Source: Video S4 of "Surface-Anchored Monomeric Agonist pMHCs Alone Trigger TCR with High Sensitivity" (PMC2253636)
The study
The authors build artificial antigen-presenting surfaces from glass-supported fluid lipid bilayers or plastic carrying defined proteins, and test what peptide-MHC (pMHC) needs in order to trigger the TCR of mouse CD4+ T cells.

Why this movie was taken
It is one of a set in which the agonist pMHC IEk-MCC is diluted with different proteins. Here IEk-MCC is mixed 1:1,000 with IEk-HSP70, which carries an endogenous peptide, and anchored by HisTags to an NTA-Ni bilayer; the method also adds ICAM-1 for adhesion. Primed T cells from AD10 TCR transgenic mice, loaded with the calcium dye fura-2, are introduced onto the bilayer. Pseudocolour shows intracellular calcium as the 340 nm/380 nm ratio; no colour scale is printed in the frames. Single panel, 40x oil objective, 25 °C. Images every 5 s, stated as 30 min (the file has 327 frames, about 27 min at that interval); playback 25 times real time. No clock or scale bar.

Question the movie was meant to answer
Does intracellular calcium change in T cells on this bilayer, and if so when, in which cells and for how long?

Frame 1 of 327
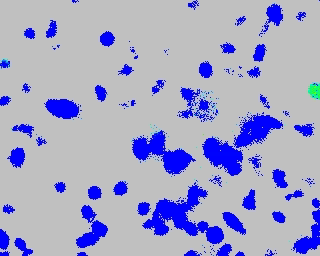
These primed AD10 CD4+ T cells are mostly at resting calcium, so few, if any, are signalling through the TCR yet. Nearly every fura-2-loaded cell sits at one uniform ratio, which I take to be the low end because no scale is given. One cell at the right edge has a clearly higher ratio, but a single frame cannot say whether agonist triggered it or whether it arrived that way, for example damaged or spontaneously active.

Below the cells, a fluid bilayer carries IEk-MCC at about one in a thousand among IEk-HSP70, plus ICAM-1, which LFA-1 on the T cell can grip. From other work, TCR engagement by agonist activates Lck and ZAP-70, then PLCγ1; IP3 empties the ER store, and Orai channels open to sustain the calcium rise. The test is whether rare agonist can start this among abundant endogenous-peptide pMHC, which might help, be neutral or get in the way.

Some cells are round and others elongated or tapered, suggesting that part of the population is already adherent and polarised, probably through ICAM-1. Several are clumped, so their individual responses will be hard to separate. The sparse, speckled cells are probably dimly loaded or still above focus, and their ratios are less reliable.

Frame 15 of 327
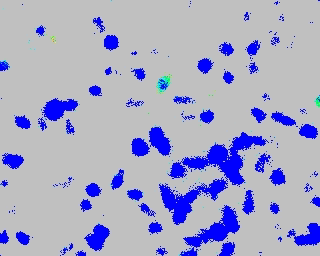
Over about 70 s, the T cells adhere and crawl but mostly do not flux calcium. Cells in the central clumps stretch, bend and exchange neighbours while their ratio stays low. This shape change fits LFA-1 gripping ICAM-1 and actin-driven migration, and shows that adhesion and crowding alone have not raised calcium here. Known TCR calcium signals tend to round T cells up and halt them, so continued crawling fits cells that have not yet been triggered.

One exception is a dim, low-ratio cell above the central group, which shifts to a higher ratio within roughly 15 s and holds it to this frame. That speed suits store release followed by Orai entry, perhaps after a chance encounter with rare IEk-MCC, but its weak dye signal makes the ratio noisy, and a newly landed cell could have replaced it. A tiny object farther left also rises, but it covers too few pixels to trust. The cell at the edge stays elevated, so it says nothing about onset.

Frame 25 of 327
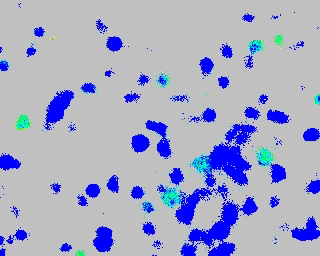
T cells have begun to flux calcium one by one, about 85 to 120 s into the movie. The cell right of the central clump rises first and climbs further over about 35 s. An elongated cell at the clump's lower left follows, then a cell at upper right, and by this frame an isolated cell at far left and one at the clump's left end. Each turns on within about 5 to 15 s, and most remain raised so far; a small cell beside the lower-left responder has already partly declined.

The lower-left and clump-end cells round up as calcium rises, fitting a TCR stop signal. Touching neighbours stay low, so the trigger acts cell by cell. Staggered onsets probably reflect different landing times and chance encounters with rare IEk-MCC, though this movie alone cannot exclude a response to IEk-HSP70. The earlier dim responder remains elevated, making noise a less likely explanation.

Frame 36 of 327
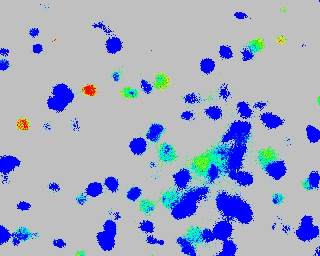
More T cells are being triggered, and those already signalling mostly climb higher, between about 120 and 175 s. The cell beside the large elongated one at upper left goes from near rest to the highest ratio in the field within about 45 s, while the isolated far-left cell climbs more slowly. Such steep, held rises fit store release followed by sustained Orai entry. New responders also appear along the lower edge, at far right, left of the central clump and, last, near the earlier dim responder.

Responses differ in strength: the lower-left responder plateaus at an intermediate level, and a small cell right of the clump peaks and partly falls within about 10 s. The small cell I described as declining has risen again, so that dip was not termination.

Within the clump, a neighbour of the responding cell at its left end now rises, although overlapping fluorescence blurs its ratio. Many touching cells remain low, arguing against a spreading wave. The large upper-left cell also shortens without fluxing, so rounding alone does not mark triggering.

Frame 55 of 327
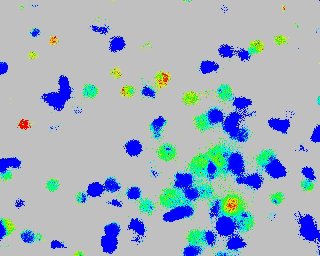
Triggering keeps recruiting T cells between about 175 and 270 s, and individual responses now diverge in time course. Below the central clump, what looked like one large low-calcium body resolves into several cells. The middle one starts to rise within 15 s, rounds up and climbs to near the top of the range by about 255 s, while a neighbour follows only in the last 30 s. That lag, with other touching cells still low, again favours separate triggering. New responders also appear above the clump and at lower left, and the clump neighbour is now distinctly raised, so blur alone does not explain it.

The upper-left cell holds the highest ratio until about 240 s, then falls within 30 s to an intermediate level, not to rest. Probably Orai entry has weakened while SERCA and plasma-membrane pumps clear calcium, perhaps settling onto a plateau. The far-left cell stays maximal and most other responders stay raised, so signalling is largely sustained so far.

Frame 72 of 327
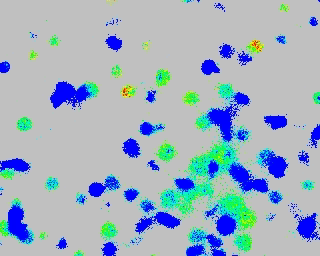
Individual calcium signals are now decaying while new ones start, so between about 270 and 355 s the population is turning over. The far-left T cell leaves its maximum at about 300 s and falls over 25 to 40 s to an intermediate ratio. The bright cell above the central group does the same in about 15 s, starting near 330 s. Like the earlier upper-left cell, both stop above rest, fitting a peak-then-plateau response in which reduced Orai entry probably balances pump clearance. Others drop further: one at upper right and a small one right of the clump approach rest, so some signals are transient, perhaps because rare agonist contacts were lost.

Two low-calcium cells along the lower edge switch on from about 325 s, each within 15 to 30 s. Below the clump, the first responder declines as its neighbour climbs, again showing independent timing. The large upper-left cell extends to touch a signalling cell yet stays low, consistent with crawling while untriggered.

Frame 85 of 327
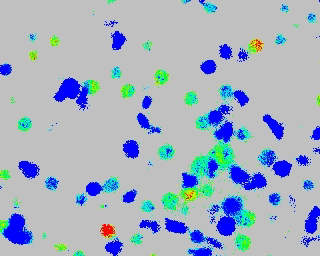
The T cells are adjusting calcium up or down individually, so one trigger does not commit every cell to the same peak and plateau. Between about 355 and 420 s, the isolated lower-left responder, already intermediate, surges to the top of the range in about 25 s and holds it. Orai entry probably strengthens as more TCRs engage or stores empty further.

A responder below the central clump instead drops to near rest by about 400 s, while its neighbour declines less. Out-of-focus haze clears over the same period, so part of that drop may be lost overlapping signal. A cell farther left dips to near rest around 390 s and recovers within about 20 s. This suggests oscillation, perhaps from IP3-driven release and pump clearance or from renewed agonist contact.

A small responder nearby climbs while the low cell touching it stays low. Several low-calcium cells keep crawling and changing shape, as expected if they remain untriggered.

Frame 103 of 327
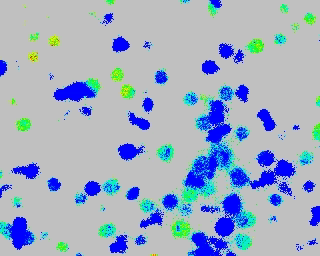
Calcium signals in several T cells are now oscillating, while others run down and a few start. Between about 420 and 510 s, the far-left cell leaves its intermediate ratio and spikes near 425, 450, 480 and 500 s, each peak higher than the last, then falls again. Its earlier "plateau" was therefore not a settled state. The 20-30 s spacing is close to the roughly 28 s calcium cycle reported in D10 T cells bound to antigen-presenting B cells (PMC7084896). It probably reflects repeated ER release and refilling, or Orai entry rising and falling, rather than one fixed influx. One of two neighbouring cells at upper left dips and recovers while the other stays high, so these cycles are not synchronised between cells.

The lower-left responder's surge ends near 450 s and subsides over about a minute to an intermediate level. A cell above the central group returns to near rest. The central clump also drops markedly at about 480-495 s, though overlapping haze may exaggerate how closely its members fall together.

A previously elongated, low-calcium cell along the lower edge starts rising near 450 s and rounds up, a late TCR-like stop response.

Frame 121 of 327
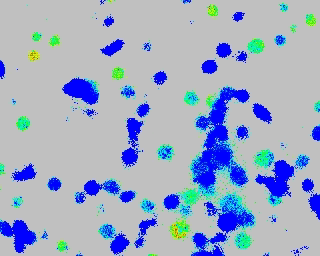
Re-firing and oscillation mark the interval between about 510 and 600 s, while several earlier signals run down. Right of the central clump, the round T cell that fluxed first there had settled to rest by about 500 s. It fires again within 5 s at 540 s, falls back in the next 5 s, then rises from about 565 s to a held, lower level. So a quiet cell has not necessarily finished; store release probably restarted first, with Orai entry sustaining the second rise. The neighbouring low-calcium cells stay low while crawling into tighter contact.

Below the clump, the middle cell that had peaked near 265 s and been at rest since about 400 s also re-fires near 545 s. It peaks at about 560-570 s, weaker than before, and is already subsiding by 585 s. A cell at the clump's right side gives a weaker pulse of about 40 s. Not every response is thus sustained.

At the upper border, a partly raised cell climbs strongly between about 560 and 590 s. Meanwhile, one of the bright pair at upper left drops toward rest while its neighbour stays high, and a right-edge cell falls within 15 s. The large upper-left crawler increasingly covers its signalling neighbour, so that cell's apparent loss of signal may be overlap.

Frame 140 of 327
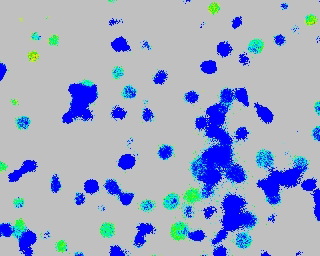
Between about 600 and 695 s, T cells that responded earlier re-fire, cycle or run down and clear first responses are few, so the number signalling at any moment understates how many have been triggered. Beside a persistent responder below the central clump, the cell at the clump's lower left that had gone quiet by about 500 s switches on again within 5 s at 650 s and stays partly raised. A cell in the lower-left cluster begins near 665 s, while those touching it stay low; overlap there earlier means this may not be its first response. Such late signals would fit continued scanning and repeated contact with rare IEk-MCC.

The cell right of the large upper-left crawler climbs from a low ratio at about 615 s, peaks near 665 s and falls most of the way back by 695 s, probably another cycle of store release, Orai entry and pump clearance. A responder along the lower edge instead rises and holds. The far-left cell and two responders near the clump subside, two of these three close to rest.

The large crawler extends and joins a small cell, yet remains low. Its neighbour's exposed rim stays raised, supporting overlap rather than lost signal.

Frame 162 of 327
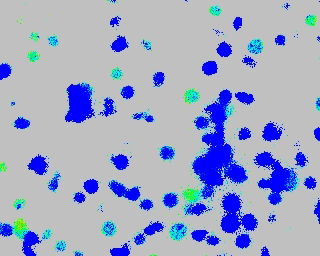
Between about 695 and 805 s, decay of calcium signals outweighs new triggering, although several T cells still re-fire or cycle. Two responders below the central clump, the isolated far-left cell and a lower-edge cell return to near rest. A round cell right of the clump falls between 730 and 770 s, then stretches toward neighbouring cells. This suggests that the calcium-linked stop signal can reverse, probably as Orai entry falls and cytoskeletal polarity returns.

The cell right of the large upper-left crawler peaks again near 720 s and weakly near 760 s. Together with its 665 s peak, this spacing of roughly 40-55 s supports repeated calcium cycling. In the lower-left cluster, one cell surges near 770-785 s, then declines, while touching cells stay low.

The isolated cell left of the upper clump, at rest by about 700 s after its earlier response, pulses near 740 s, dips by 760 s and fires again between 780 and 790 s, so it too re-fires in steps. Cells within two clusters rise, though overlap obscures their onsets. An elongated low-calcium cell rounds without fluxing.

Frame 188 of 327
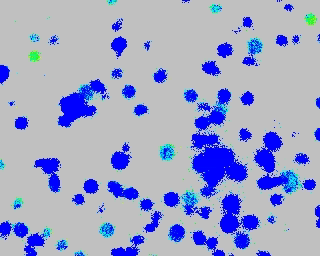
Calcium signalling keeps winding down between about 805 and 935 s, and the remaining activity consists mostly of re-firing and short pulses. The isolated T cell above the central clump stays raised until about 850 s, then sinks to near rest over about a minute. The lower-left responder also runs down after 850 s, and a lower-edge cell drops within 20 s. Probably IP3 production and Orai entry fall as agonist contacts are lost or TCR signalling is downregulated, letting pumps win.

Two cells right of the upper-left group, both earlier responders now at rest, pulse again. The dim early riser, quiet since about 480 s, spikes near 825 s and again at 910 s, each time for only 5-10 s; the other jumps near 880 s and is back at rest by about 905 s. Such pulses perhaps reflect store release without sustained Orai entry. Left of the clump, another cell climbs, reaching a high level near 915 s.

The upper-left crawler draws out pointed protrusions, re-exposing a neighbour that is still raised and then declines, which confirms masking by overlap. Its lobed outline now suggests that I may have been treating several low-calcium cells as one.

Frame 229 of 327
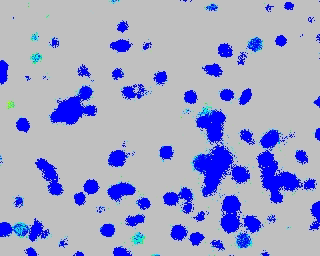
Calcium signalling continues to run down between about 935 and 1,140 s, but some T cells can still fire. The cell left of the central clump surges near 950 s, stays high to about 990 s and is close to rest by 1,050 s, so its 915 s level was not its last. Responders below and right of the clump, and the neighbour of the upper-left crawler, also reach or approach rest.

Re-firing is now often very brief: the clump's lower-left responder flashes for a single 5 s interval at 990 s, and the dim early riser pulses near 1,050 s. One of the small bright pair at upper left falls nearly to rest by 1,040 s and is raised again by 1,085 s; a round upper-right cell dips near 1,005 s, recovers, and drops again after 1,125 s. These repeats probably reflect renewed TCR contacts or intermittent Orai entry: the machinery remains competent even though most cells are quiet.

At the clump's left side, one cell rises from about 1,005 s and declines by 1,140 s while touching cells stay low. Right of the clump, a cell that had stayed low, and had earlier rounded without fluxing, pulses from 1,115 to about 1,130 s, apparently its first response. Along the lower edge, a small cell that had responded near 400 s fires again near 1,140 s. Many quiet cells keep changing shape, suggesting preserved motility.

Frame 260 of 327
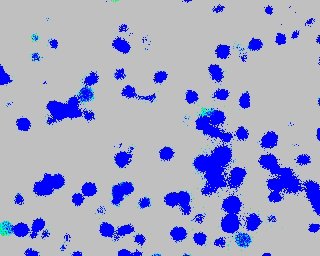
Most T cells stay near resting calcium between about 1,140 and 1,295 s, but a few still fire, so signalling is sparse rather than finished. The cell touching the upper-left crawler, probably the same neighbour that cycled earlier, rises by 1,165 s, peaks near 1,220-1,230 s and falls to only slightly above rest. In the lower-left cluster, one cell returns to rest by 1,165 s; the edge cell touching it, which had signalled in earlier minutes, fires again near 1,220 s, peaks around 1,240-1,270 s and starts to fall, again favouring separate triggering.

The dim early riser, otherwise at rest, flashes at 1,235 s and is back to rest within 5-10 s. A small far-left cell is raised around 1,170-1,200 s and again near 1,270 s, low in between, suggesting renewed store release or intermittent Orai entry. The small lower-edge cell that had just re-fired subsides within about 20 s, and the round upper-right cell reaches rest by 1,165 s.

Quiet cells keep moving: an elongated pair bunches together, and one cell draws out a thin tail, probably a trailing uropod. Declining calcium has therefore not meant loss of motility.

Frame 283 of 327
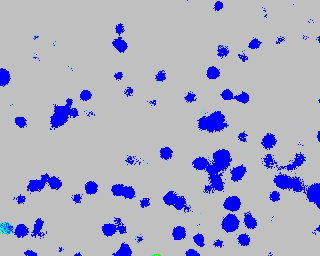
Calcium is close to rest in almost all the T cells between about 1,295 and 1,410 s, and the remaining activity is mainly brief pulses. The upper cell of the central clump rises for about 10-15 s around 1,370 s while the cells touching it stay low. A cell at upper right gives a weak pulse near 1,355 s, and the dim early riser another near 1,400 s. Such spikes probably reflect store release without lasting Orai entry, as if an agonist contact were too brief to maintain IP3.

Existing signals run down too: the lower-edge responder right of centre reaches rest by about 1,370 s, and the crawler's neighbour declines to rest by the end. The far lower-left cell drops to near rest by about 1,320 s, but is raised again from about 1,350-1,360 s, so its signal also recurs; a cell cut off by the lower border is still high.

Quiet cells keep remodelling; one right of the clump spans to a neighbour by a thin, curved process. The abrupt shrinkage and fading of many cells at 1,405-1,410 s is probably a focus or signal-threshold change, so late losses of dim signal are uncertain.

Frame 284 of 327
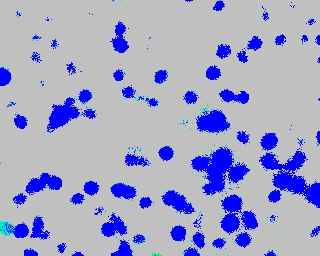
The T cells show no new calcium response over these 5 s, about 1,410 to 1,415 s: nearly all stay near rest. The far lower-left cell stays slightly raised and the one cut off by the lower border is still high, so a little signalling persists, probably through residual Orai entry.

Cells across the whole field look larger at once, and several faint ones reappear. Unconnected cells would not spread together in one interval, so focus or the signal threshold has probably recovered. This supports reading the earlier shrinkage as an imaging effect and argues against cell loss or detachment. The scattered higher-ratio specks around resting cells are likewise probably noise in weak fura-2 signal, not local calcium entry.

One correction: the process I called thin, right of the clump, now looks like a broader bridge between two cells, so its thinness was at least partly lost dim signal.

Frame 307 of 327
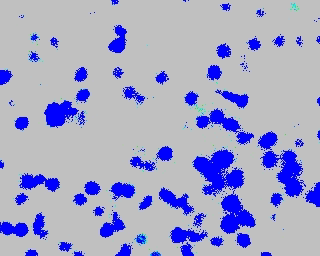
Calcium stays near rest in nearly all the T cells between about 1,415 and 1,530 s, and the last signals are small or brief. The far lower-left cell flares at 1,420-1,425 s, then falls to near rest by about 1,450 s, with only traces left until about 1,500 s. A small lower-edge cell, already a repeat responder, surges at 1,470 s and falls most of the way back within 20 s, and one of the small upper-left pair pulses at 1,475 s for about 10 s; both are probably store release without sustained Orai entry. The cell cut off by the lower border declines unevenly. A faint cell at upper right rises by 1,490 s and stays raised, but its weak dye signal makes that tentative.

The quiet cells remain motile, so low calcium here does not mean poor health. Right of the central clump, the bridge between two cells opens by about 1,490 s as one withdraws and lines up with the cells below. Above the clump, a compact low-calcium group spreads into three cells, and the upper-left crawler rounds up without fluxing. Contact and shape change still occur without triggering, leaving rare agonist contacts or downregulated TCR signalling as plausible reasons for the quiet.

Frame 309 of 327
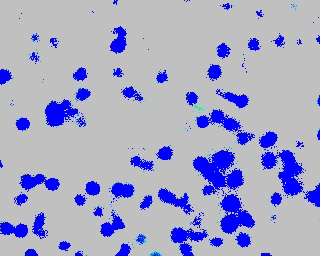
The T cells show no new calcium response between about 1,530 and 1,540 s, and the field stays close to rest. The small lower-edge cell that surged earlier and the cell cut off by the lower border both remain slightly raised, so a little Orai entry probably still balances pump clearance in them. The faint upper-right cell reads lower and covers fewer pixels, which further weakens the case that it was a real, lasting response.

Almost every cell briefly shrinks or fades and then recovers within these 10 s, which fits a focus or signal-threshold change rather than simultaneous contraction or detachment. As the haze thins, the central clump separates into an elongated cell and several rounder ones with narrow gaps between them. Some neighbours I described as touching may therefore only have been joined by blur, so my argument that contact does not spread triggering is less secure for this clump.

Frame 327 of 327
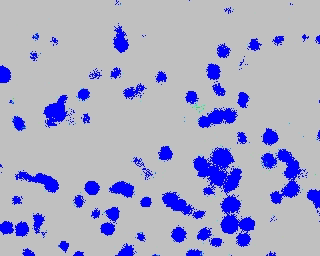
The population ends near resting calcium, with only one clear cell still firing between about 1,540 and 1,630 s. The T cell cut off by the lower border surges near 1,560-1,585 s, then falls to near rest by about 1,600-1,615 s, so the slight elevation I read as balanced residual Orai entry was not a settled state. Its small neighbour declines to rest by about 1,585 s, as pumps presumably outpace entry. A faint, scattered patch above the clump stays raised to the end, but it is too dim to tell a lasting signal from a damaged or poorly loaded cell.

Quiet cells still move: the tapered body above the clump thins and separates into two cells by about 1,585 s, and the lower-left pair stretches into a chain, both without fluxing.

Overall, many T cells on this bilayer fluxed one by one, mostly first in the opening eight to nine minutes, with pulses, oscillations, re-firing or rises lasting minutes. That fits rare IEk-MCC triggering cells amid abundant IEk-HSP70, but crediting the agonist needs an IEk-HSP70-only control. The final quiet could reflect TCR downregulation or loss of productive contacts; this movie cannot tell which.

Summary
Primed AD10 T cells crawl on ICAM-1 and scan a bilayer of abundant IEk-HSP70 containing rare IEk-MCC. From other work, productive TCR engagement activates PLCγ1; IP3 then empties the ER store, and Orai entry sustains calcium while pumps clear it.

Almost all cells began near resting ratio. Apart from one cell already raised and one or two tentative early risers, they stayed there for about 85 s while adhering and moving. Cells then fluxed one by one, each rising within seconds to tens of seconds, and several rounded up. Recruitment was strongest up to about 350 s, and most first responses had begun by about 500 s. Early responders were declining from about 240-300 s, some to intermediate levels, and the number raised peaked near 450-550 s, then halved by about 750 s. Many later rises were earlier responders firing again. By 1,300-1,410 s nearly all cells were near rest, with isolated pulses until about 1,585 s. Quiet cells kept changing shape and contacts, so low calcium did not mean immobility.

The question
Yes: intracellular calcium rises in many, but not all, T cells on this bilayer, with about 40 raised at the height. Onsets are staggered, mostly between 85 and 500 s. Few clear first responses come later, including one cell quiet until 1,115 s. Individual responses range from pulses of 5-20 s to elevations lasting many minutes, often with dips and re-firing. Frame 1 shows rest, frame 72 widespread signalling, frame 140 mixed decay and activity, and frames 283 and 327 near-complete quiet.

The movie answers when and how long clearly for isolated cells, but only partly for clumps, where blur hides onsets, and for the population, because landing times are unknown. Companion movies help with cause: on GFP-HisTag alone essentially no cell fluxed, whereas IEk-MCC at 1:1,000 in GFP-HisTag or IEk-ER60 also gave early, staggered flux that ran down. Rare agonist is therefore enough to trigger without an endogenous-peptide pMHC, and is the likely trigger here. An IEk-HSP70-only bilayer would still be needed to exclude HSP70, and one movie per condition cannot show whether it helped. Later work on bilayers with IEk-MCC and ICAM-1 found that abundant non-stimulatory IEk complexes, including IEk-ER60, did not sensitise T cells (PMC10626418).

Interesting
1. Calcium cycles and re-firing. The far-left cell spiked about 20-30 s apart and the cell right of the upper-left crawler about 40-55 s apart. The first responder right of the clump, the middle cell below it and its lower-left responder returned to rest, then fired again after about 40-150 s. One early riser gave brief pulses near 825, 910, 1,050, 1,235 and 1,400 s. D10 T cells bound to B cells cycle at about 0.036 Hz (PMC7084896). Store release and refilling, or repeated agonist contacts, could explain this. Confidence is good for re-firing, moderate for regular cycles. Test: image labelled IEk-MCC with calcium, and block Orai or IP3 receptors.

2. Quiet despite continued contact. Most signals ended while cells remained present and motile. The same decline on GFP-HisTag and IEk-ER60 bilayers shows it is not peculiar to IEk-HSP70. TCR downregulation, lost contacts or HisTagged pMHC leaving the bilayer could explain it. Test: add fresh cells to the old bilayer, move quiet cells to a fresh one, and measure surface TCR and bilayer pMHC.

3. Persistent non-responders. The large upper-left crawler, possibly several cells, stayed low while neighbours fluxed. Such cells might differ in activation state, TCR level or identity, or simply have missed agonist; one low cell that finally pulsed at 1,115 s shows that long silence need not mean inability. Confidence is low to moderate. Test: add ionomycin at the end, then stain for TCR and CD4.

